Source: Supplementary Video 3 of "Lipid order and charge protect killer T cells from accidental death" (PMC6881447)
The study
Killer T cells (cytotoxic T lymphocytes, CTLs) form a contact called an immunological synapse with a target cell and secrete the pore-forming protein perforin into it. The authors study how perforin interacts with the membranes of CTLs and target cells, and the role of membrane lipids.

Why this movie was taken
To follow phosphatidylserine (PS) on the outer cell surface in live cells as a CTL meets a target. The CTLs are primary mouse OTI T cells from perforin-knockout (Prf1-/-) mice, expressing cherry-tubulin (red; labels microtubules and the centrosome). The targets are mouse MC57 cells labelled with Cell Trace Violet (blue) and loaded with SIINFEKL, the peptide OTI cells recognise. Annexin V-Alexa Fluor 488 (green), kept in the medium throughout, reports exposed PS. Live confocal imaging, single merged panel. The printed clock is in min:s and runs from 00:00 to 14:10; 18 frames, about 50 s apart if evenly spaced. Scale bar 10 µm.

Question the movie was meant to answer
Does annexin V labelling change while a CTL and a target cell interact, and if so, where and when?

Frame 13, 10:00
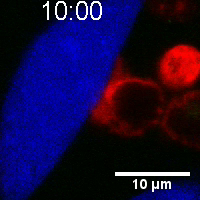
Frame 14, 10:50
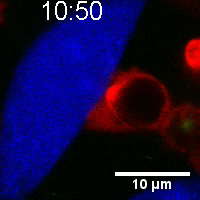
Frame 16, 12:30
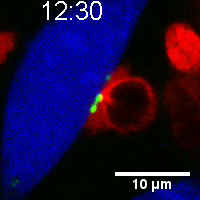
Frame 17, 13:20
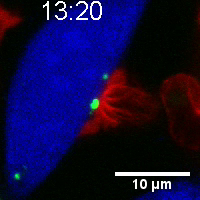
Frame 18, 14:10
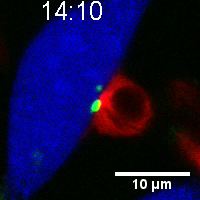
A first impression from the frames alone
Focal PS labelling appears inside the synapse only after apparent centrosome docking, without perforin. Seen: the contact is unlabelled in this plane from 05:50 to 10:50. The tubulin focus is apparent at 10:50, a tiny spot appears at 11:40, bright joined spots at 12:30, and focal signal remains at 14:10. It stays beside the tubulin focus and does not fill the contact. Established: granules fuse near the docked centrosome, and Prf1-/- CTLs can still degranulate. Inference: PS may arrive on granule membrane or secreted vesicles, or through local scramblase activity. Perforin pores are excluded as the cause. The membrane of origin is unresolved, and this is one conjugate.

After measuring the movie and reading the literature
Lipid signal appears at killer-cell contact after docking
In one killer T cell lacking perforin (1 of 1 lasting contact filmed), a bright spot of exposed phosphatidylserine appeared at the contact with its target about one to two minutes after the cell's microtubule centre became visible there; the paper itself shows this, and the movie cannot tell what caused it or which cell the lipid belongs to.

Killer T cells turn their centrosome to the contact with a target before releasing granules there. The reader noticed annexin V, which reports exposed phosphatidylserine (PS), lighting up at such a contact after docking, in a cell lacking perforin, and suggested secretion.

What the claim most needs is missing: a secretion reporter, separately tagged membranes, z-stacks and degranulation- or scramblase-deficient cells. None can be recovered from this movie, and the paper's other two movies do not repeat the assay. Everything rests on one conjugate (1 of 1) in one plane.

Within that limit the observation holds. The contact is at background in 7 of 7 frames from 05:50 to 10:50. A 0.59 µm² spot appears at 11:40, covers 3.2 µm² at 12:30 and persists without further growth to 14:10. The onset frame does not change for thresholds of 40 to 100, and the detector finds earlier green elsewhere. The tubulin focus is measurable at 10:00, slightly earlier than reported, so the lag is 50-100 s. The main signal lies 1.1-1.5 µm from the tubulin peak.

Several measurements cut against a tidy secretion story. A second, mobile spot lies 2.4-3.9 µm from the first, on the target side of the edge. Green also appears elsewhere on the target and on undocked CTLs. The authors state that polarised CTLs always carry PS in the uropod (Supplementary Fig. 9), so an existing patch could travel to the synapse; none is seen on this cell's free surface in frames 8-14, but only one plane was imaged. Target-type EL4 cells can show annexin V patches before perforin (Figure R3), so removing perforin does not assign the signal to the CTL. Ectosomes bud opposite the centrosome even in Rab27-deficient CTLs, so timing after docking does not single out granules.

I infer CTL-derived membrane at about 0.7 and secretion specifically at about 0.2.

The paper already shows this result. Figure 7d is a montage of these frames, including the faint first spot, with the docked centrosome and Prf1-/- genotype in its legend. In review the authors conceded the membrane of origin was not settled, favoured flippase inhibition and called synaptic PS apparently constitutive. The delayed onset is a mild, single-cell tension with that.

What remains new is a lag measured in one cell and a sensible, untested idea. Annexin V imaging in Rab27-deficient CTLs with a granule reporter and tagged membranes would decide it.

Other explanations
1. Secreted granule or multivesicular membrane/vesicles (reader's lead), about 0.2. For: beside the focus, after docking; multicore granules are proposed to carry exosomes and fuse at the synapse. Against: no secretion reporter; the second spot is 2.4-3.9 µm off.
2. An existing uropod PS patch carried to the synapse, about 0.2. For: the authors state that on polarised CTLs non-apoptotic PS is always in the uropod (Supplementary Fig. 9); I infer that it could move along with the centrosome. Against: no green on the CTL's free surface in frames 8-14, 0 of 7, though only one plane; at 11:40-12:30 the area grows at the contact.
3. TCR ectosomes, about 0.15. For: bud opposite the centrosome, enter targets, form without Rab27a/b granule release. Against: PS on them not reported in the text searched.
4. Local scrambling or flippase inhibition, about 0.15. For: authors' mechanism. Against: does not by itself give tight foci.
5. Target-cell PS without perforin, about 0.15. For: Figure R3a; blue-side second spot; distant green on target. Against: no general target rim label.
6. Debris, focus shift or late annexin entry to a tight cleft, about 0.15. For: loose green objects and one plane. Against: nuclear section comparable in frames 13-16.
Noise and repeated frames: excluded.

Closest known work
PMC6881447 (opened; source, nearest): same cell, frames and claim. Left as new: only the measured lag of 50-100 s in one cell and the untested secretion idea.
PMC7614748 (opened passages): CTL synaptic ectosomes independent of granule release; TCR and DAG, not PS.
PMC8599986 (opened passages): TCR activation exposes PS on CD8 T cells, citing Fischer 2006 (original not opened); no synapse timing.
PMC3171411 (opened passages): perforin-driven PS externalisation in targets; here CTLs lack perforin.
PMC8330931 (opened, searched for PS words): NK degranulation and presynaptic lipid packing, not exposed PS.
PMC8873490 (opened passages): multicore granules proposed to carry exosomes; no PS passage found.
PMC9203538 (opened, no PS match): trans-synaptic vesicles.
PMC6470250 (opened passages): review of synaptic phospholipids.

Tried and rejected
Noise, repeated frames: rejected. Threshold artefact: rejected, onset stable from 40 to 100. Loss of green sensitivity before 11:40: rejected. Focus shift: unlikely for frames 14-16, not excluded. Videos 1 and 2 as replicates: rejected, different assay. An automated pre-perforin count in Video 1 gave 3 of 11, 4 of 12 and 5 of 11 red objects with adjacent white pixels in frames 1-3, then 6 of 11 in frame 4 and 0 of 3 in frame 5; segmentation is unstable and includes fragments and possibly dead bodies, so I use it only for presence, not a fraction. Ten literature searches found no paper linking synaptic PS to degranulation; that is not proof of absence. Corrected from my first draft: second-spot distance, relative weight of the uropod and target rivals, and secretion probability (0.3 to 0.2).

